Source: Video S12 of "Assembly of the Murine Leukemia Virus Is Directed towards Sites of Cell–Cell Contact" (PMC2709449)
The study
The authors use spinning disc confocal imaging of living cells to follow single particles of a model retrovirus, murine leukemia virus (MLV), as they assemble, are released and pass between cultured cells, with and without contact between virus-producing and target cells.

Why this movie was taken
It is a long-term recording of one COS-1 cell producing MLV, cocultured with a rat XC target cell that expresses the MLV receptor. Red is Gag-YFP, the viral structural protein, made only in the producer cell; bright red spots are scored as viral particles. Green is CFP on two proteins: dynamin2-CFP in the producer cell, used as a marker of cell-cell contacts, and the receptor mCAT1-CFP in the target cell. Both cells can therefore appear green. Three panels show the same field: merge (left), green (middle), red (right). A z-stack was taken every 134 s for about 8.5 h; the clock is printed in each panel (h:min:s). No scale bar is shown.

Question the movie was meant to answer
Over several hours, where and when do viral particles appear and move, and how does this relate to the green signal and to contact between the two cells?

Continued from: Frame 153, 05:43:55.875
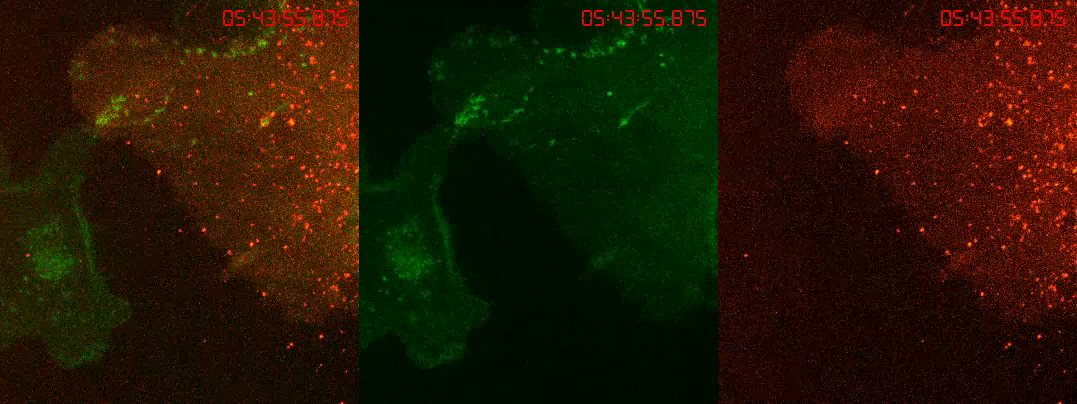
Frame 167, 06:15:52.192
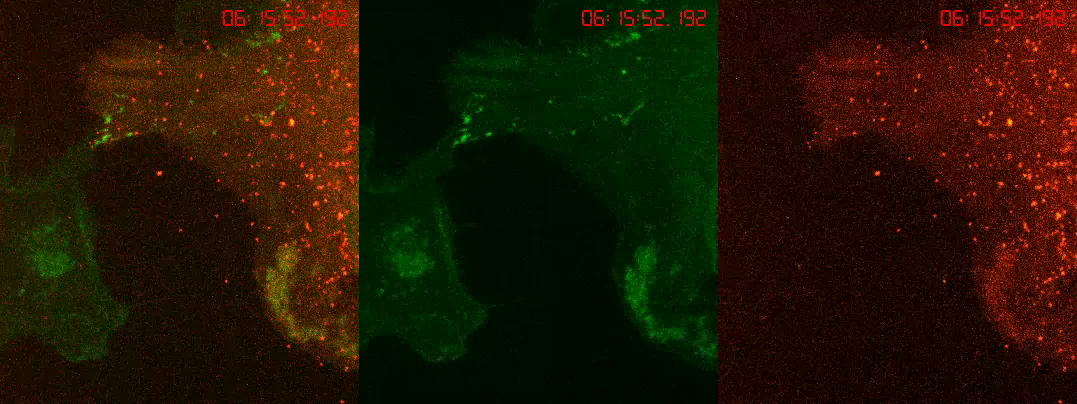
The producer is now stretched between an anchored contact and a retracting free edge, then starts a new protrusion away from the target. Its margin withdraws into a deepening concave arc while the upper lobe stays tethered. From about 348 min, and more clearly by 364 min, lengthwise streaks of diffuse Gag form in that lobe, probably folds or thicker ridges under tension.

The contact's CFP comb breaks into puncta by about 355 min, some later strung along the taut lower edge. The target's arm still reaches them, so the anchorage weakens but holds. Gag puncta now collect there: one or two lie on the tip of the target's arm, beyond the producer's Gag haze, from about 368 min, and by 375 min a short row follows the contact's lower edge. Particles are therefore beginning to cross again.

Retraction strands more Gag particles. One stays fixed from the cell edge until it lies far outside it, and several join it beyond the margin by about 364-371 min, the strongest support yet for release onto the substrate.

By 371 min a lower lobe protrudes with a thick curved CFP band, again consistent with dynamin2-rich ruffling without contact. Diffuse Gag is raised there too, so thickness contributes. The target's internal punctum can no longer be followed after about 371 min.

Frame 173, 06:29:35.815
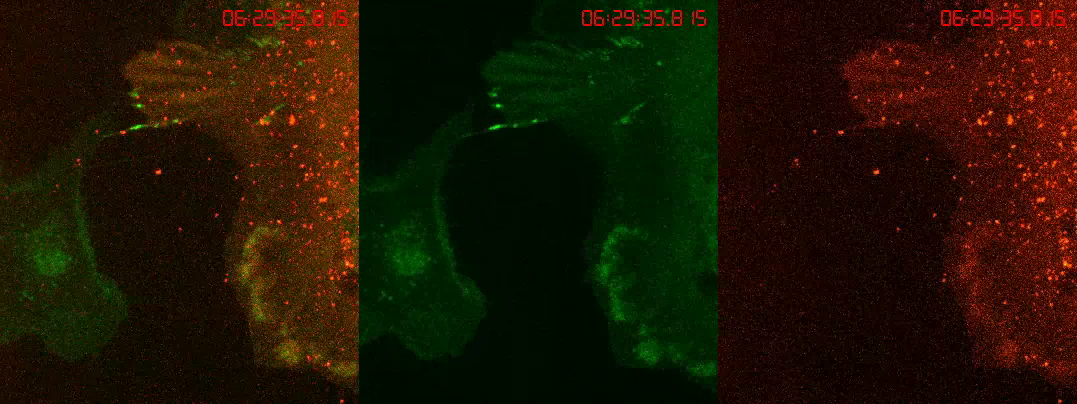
Several Gag-labelled particles now pass along the stretched contact onto the target's arm, the clearest multi-particle transfer so far. The row of Gag puncta along the contact's lower edge persists, and by about 377-379 min three or more puncta already lie on the arm. Puncta then spread farther along it, until by 390 min some sit near the arm's base, one or two dim ones lie inside the cell body, and others still dot the bridge. They move toward the target as the producer's upper lobe withdraws, and the bright substrate-bound punctum nearby stays fixed, so neither drift nor producer movement explains this. Filopodial surfing on retrograde actin flow is likely, although individual tracks and source buds are not resolved.

Over about 368-386 min, puncta beside the contact are roughly 1.8 times as dense as elsewhere along the producer's edge, a local enrichment that could mean assembly at the contact or particles collecting there.

The CFP comb draws into one taut bridge, probably mCAT1-rich target filopodia under load, while its upper puncta are carried off with the lobe.

Away from the target, the producer's lower lobe advances behind its CFP ruffle band, and its edge reaches stranded Gag particles.

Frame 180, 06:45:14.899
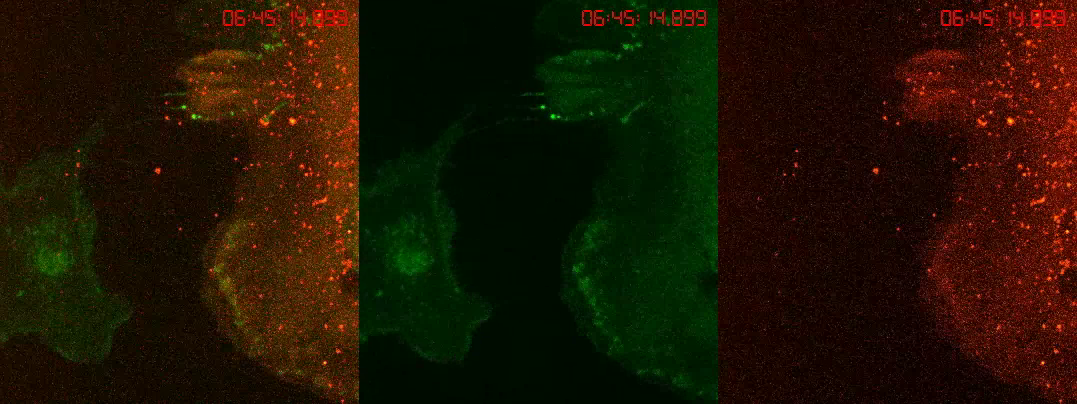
The target reels the Gag-labelled particles from the bridge down to the base of its arm, strengthening the case for multi-particle transfer. A pair of Gag puncta draws together on the outer arm by 392 min and nears its base by 394-399 min. Progress then slows, leaving a small group there at 405 min. This matches the earlier travel-then-pause pattern, perhaps marking the end of surfing along the filopodium. Entry is not seen for this group, but a separate Gag punctum appears within the target's internal CFP cluster from about 400 min. It could be a particle taken up from the earlier arrivals, though its path was not followed.

The producer's upper lobe withdraws while faint filaments still span the widening gap. The CFP bridge condenses into puncta at the lobe's margin with prongs facing the target, probably anchored filopodial tips. Two Gag puncta hold position from about 401 min as the lobe recedes, so they are probably stranded on substrate or retraction fibres rather than being transferred.

Away from contact, the lower lobe spreads until about 403 min, then slows as its CFP ruffle band fades, again linking the band to protrusion.

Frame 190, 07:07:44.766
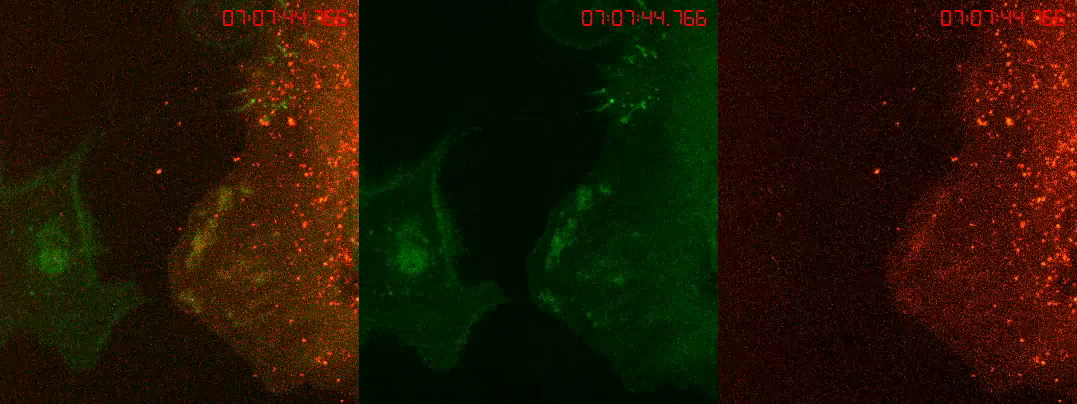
The producer gives up its upper lobe and pushes its lower lobe toward a different part of the target, so the site of possible contact shifts. The upper lobe retracts almost completely by 428 min. Its CFP puncta and short prongs move back with it while faint filaments still trail toward the arm, so these anchors probably sit on the producer's surface. Several Gag puncta stay fixed as the lobe slides past them, again suggesting particles left on substrate or retraction fibres. One is lost by 428 min, with no visible track to the target.

In the target, the Gag group at the arm's base breaks up. Between about 407 and 416 min single puncta spread from it into the cell body, one coming close to the internal CFP cluster at 411 min. Two or three stay at the base until about 423 min, then cannot be followed. This is probably the next step after transfer, surface movement or uptake, which the images cannot separate. Another punctum persists inside the CFP cluster.

The lower lobe spreads steadily over other stranded particles. Its CFP band condenses into patches from about 416 min, with diffuse Gag also raised, so ruffles or thicker folds are likely. The target extends a pointed protrusion toward this lobe, and by 428 min the cells almost touch, perhaps through a thin process. Puncta are not gathering at this edge.

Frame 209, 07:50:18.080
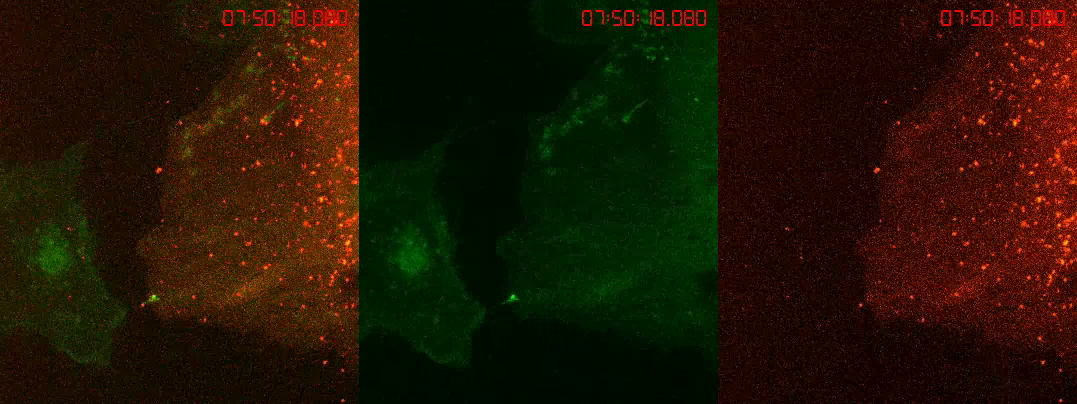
The producer makes a new contact with the target through its lower lobe, at a single point. The lobe advances until about 457 min, and its CFP ruffle band breaks up there as spreading slows. Between about 448 and 457 min, a compact CFP spot appears where the lobe meets the target's lower corner. A thin filament then tethers the cells as the corner draws back slightly. The spot outlasts the ruffles, which better fits an anchored target filopodium with mCAT1 clustered by Env, though dynamin2 may contribute.

Inside the target, several Gag puncta from the earlier transfers wander over the cell body, and one persists within the internal CFP cluster until about 463 min. On average about four puncta per frame are seen on the target now, against one or two in the first hour, so it has gained Gag-labelled particles.

Gag puncta also appear across the lobe from about 448 min, again consistent with delayed assembly on recently spread membrane, or delivery to it. They remain scattered. One punctum lies beside the contact by 470 min, too little to show redirected assembly, and no transfer across this contact is clear yet.

The upper flank also re-spreads behind CFP patches away from the first target, enclosing an old CFP streak and reaching the bright stranded Gag particle, which stays fixed. Meanwhile the target's former arm largely retracts.

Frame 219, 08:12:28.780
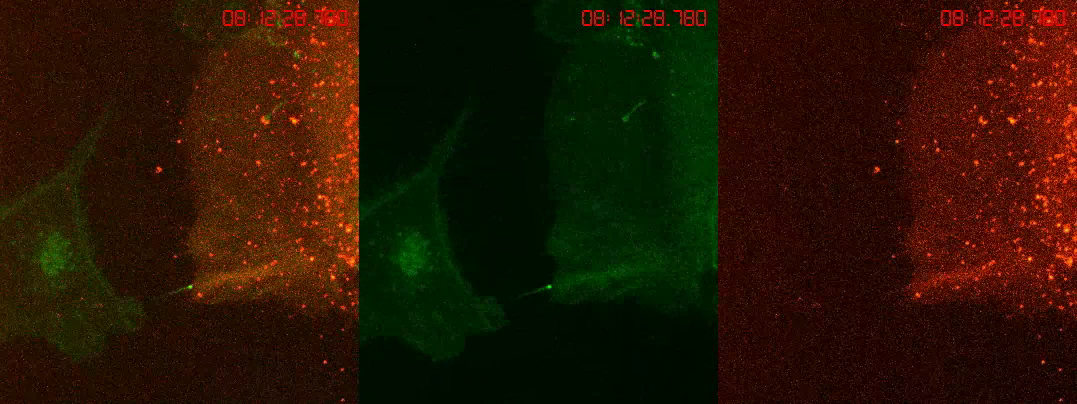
The target now draws a Gag-labelled particle across the new lower contact, the clearest single-particle transfer so far. The punctum beside the contact at 470 min holds until about 475 min, reaches the target's tip by 477 min, lies over its corner by 481 min, then slows and barely moves at 486-488 min. It moves away from the producer while the target's edge changes little. Surfing along the filament is likely, and the slowing repeats the travel-then-pause pattern. By 492 min it is no longer clear; uptake, focus or bleaching could explain this. Its budding site was not resolved.

The producer retracts faster after about 481 min. Its edge stays pointed at the CFP spot, which keeps a tail toward the target, while a ridge of CFP and diffuse Gag behind it suggests folds under tension. Retraction again exposes the fixed bright particle. The upper CFP ruffles fade by 488-492 min.

The target re-extends its upper arm, without reaching the producer. Gag puncta remain scattered, so transfer occurs without obvious enrichment of assembly at the contact.

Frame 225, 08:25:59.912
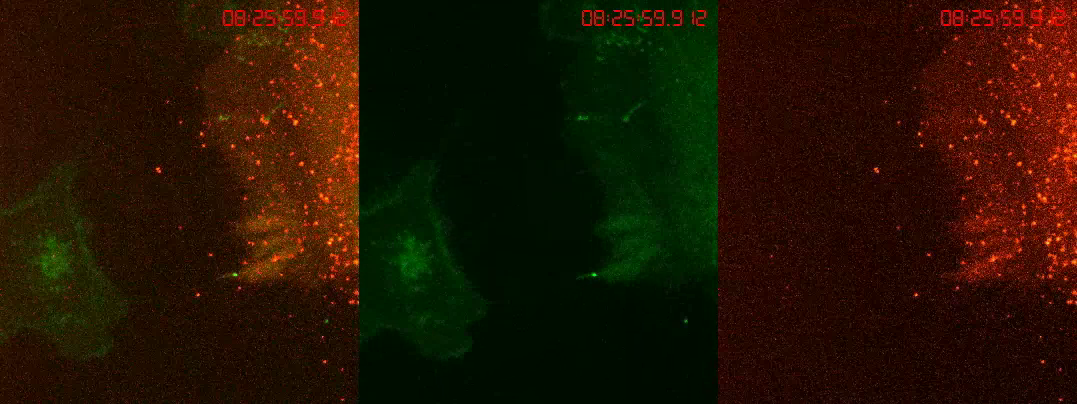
The producer retracts from its lower contact, and the link to the target appears to be failing. Its lower margin is pulled into a concave arc, and diffuse Gag and CFP gather into ridges converging on the contact, probably membrane folds under tension. The CFP spot elongates briefly at about 497 min, then travels back with the margin, its tail shortening until no filament can be followed to the target by 506 min. This fits a target filopodial tip stuck to the producer, probably through Env-mCAT1 binding, whose shaft has thinned or torn.

The Gag punctum beside the spot at 492 min stays fixed as the edge withdraws, ending outside the cell with other stranded particles. Being next to a contact therefore does not ensure transfer.

On the upper flank, a short CFP streak brightens from about 503 min without target contact; dynamin2 or retained filopodial membrane could explain it. The target's upper arm shortens again. Gag puncta remain scattered, with no new transfer.

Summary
The producer COS-1 cell made Gag throughout, as diffuse signal plus puncta that were mostly deep at first and wider spread later. Its edge cycled between ruffled protrusion and retraction, while the mCAT1-CFP target cell reached it with thin processes. Contacts with this target were small and transient: first from about 11-18 min, rebuilt by 165-194 min, failing by 262 min, renewed by about 305-312 min, and moved to a lower site at about 448-457 min before apparently failing by 506 min. From about 192 min a second CFP-bearing cell without Gag haze lay against the producer's upper margin, with CFP puncta along the border and Gag puncta over it.

CFP-rich streaks marked the contacts, probably anchored target filopodia with Env-clustered mCAT1. In another recording from this study, made without dynamin2-CFP, receptor CFP alone clusters brightly at the contact, so dynamin2 is not needed to explain them, though it may contribute.

Gag-labelled particles moved onto or along target processes at about 68-108, 233-276, 368-405 and 475-488 min, with a probable further one at 192-194 min. They often slowed near the cell body. Puncta on the target rose from one or two per frame in the first hour to about four in the last two hours. One was there at the start. Surfing on retrograde actin flow is likely (PMC3185721), but endosomal transport remains possible, and neither budding nor fusion was resolved. Other particles stayed fixed where the producer had retracted, apparently left on the substrate, from as early as 88 min.

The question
The movie answers this partly. Particles appear mainly across the producer's established area, and new lamella fills in only later (about 321-330 and 448-470 min). Transfer follows contact: puncta line the bridge and arm at 06:29:35, and one crosses the lower contact at 475-488 min. CFP is an imperfect guide, because strong bands form in ruffles without contact (04:56:36); along the middle of the facing edge, away from the main contacts, band strength rises and falls with protrusion speed (correlation about 0.7). CFP and contact also precede local Gag puncta (02:53:59).

Puncta do appear at contacts just before several transfers (about 66, 185, 228 and 375 min), by assembly or collection there. Their density beside the contact was about 1.8 times that elsewhere along the edge at 368-386 min and 1.4 times at 72-99 min, but equal or lower in most other contact periods. So I saw no sustained enrichment. Reports of strongly preferential MLV assembly at contacts, dependent on the Env tail (PMC3185707), concern epithelial cells; these slender contacts neither show that strength nor exclude it.

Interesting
First, retraction leaves Gag particles fixed outside the cell; one bright particle holds its place from 06:29:35 to 08:25:59, even after the producer re-spreads to it. They may form a reservoir on matrix or unresolved retraction fibres. I am confident they are immobile, less so of what holds them. Membrane and matrix labels, with fresh target cells added, would test attachment and infectivity.

Second, one transferred particle crept along the arm, paused at its base, then moved inward at least three times faster (about 271 min). This may mark a change from surface surfing to uptake and microtubule transport. Confidence is moderate for one track. Surface-quenchable Env or capsid labels with endosome markers would test it.

Third, CFP puncta stay with the producer after contacts fail and move deeper. The producer may tear off and internalize mCAT1-bearing filopodial tips, which could deplete receptor locally. Confidence is moderate, because dynamin2 shares the CFP. Separate fluorophores, a surface-quenchable mCAT1 tag and Env-deficient virus would test this.

Fourth, diffuse Gag enters new lamella well before puncta appear. Assembly may need membrane maturation or Gag delivery. Confidence is low to moderate, since thickness and particle movement confound it. TIRF imaging of single assemblies with membrane and PI(4,5)P2 markers would help.

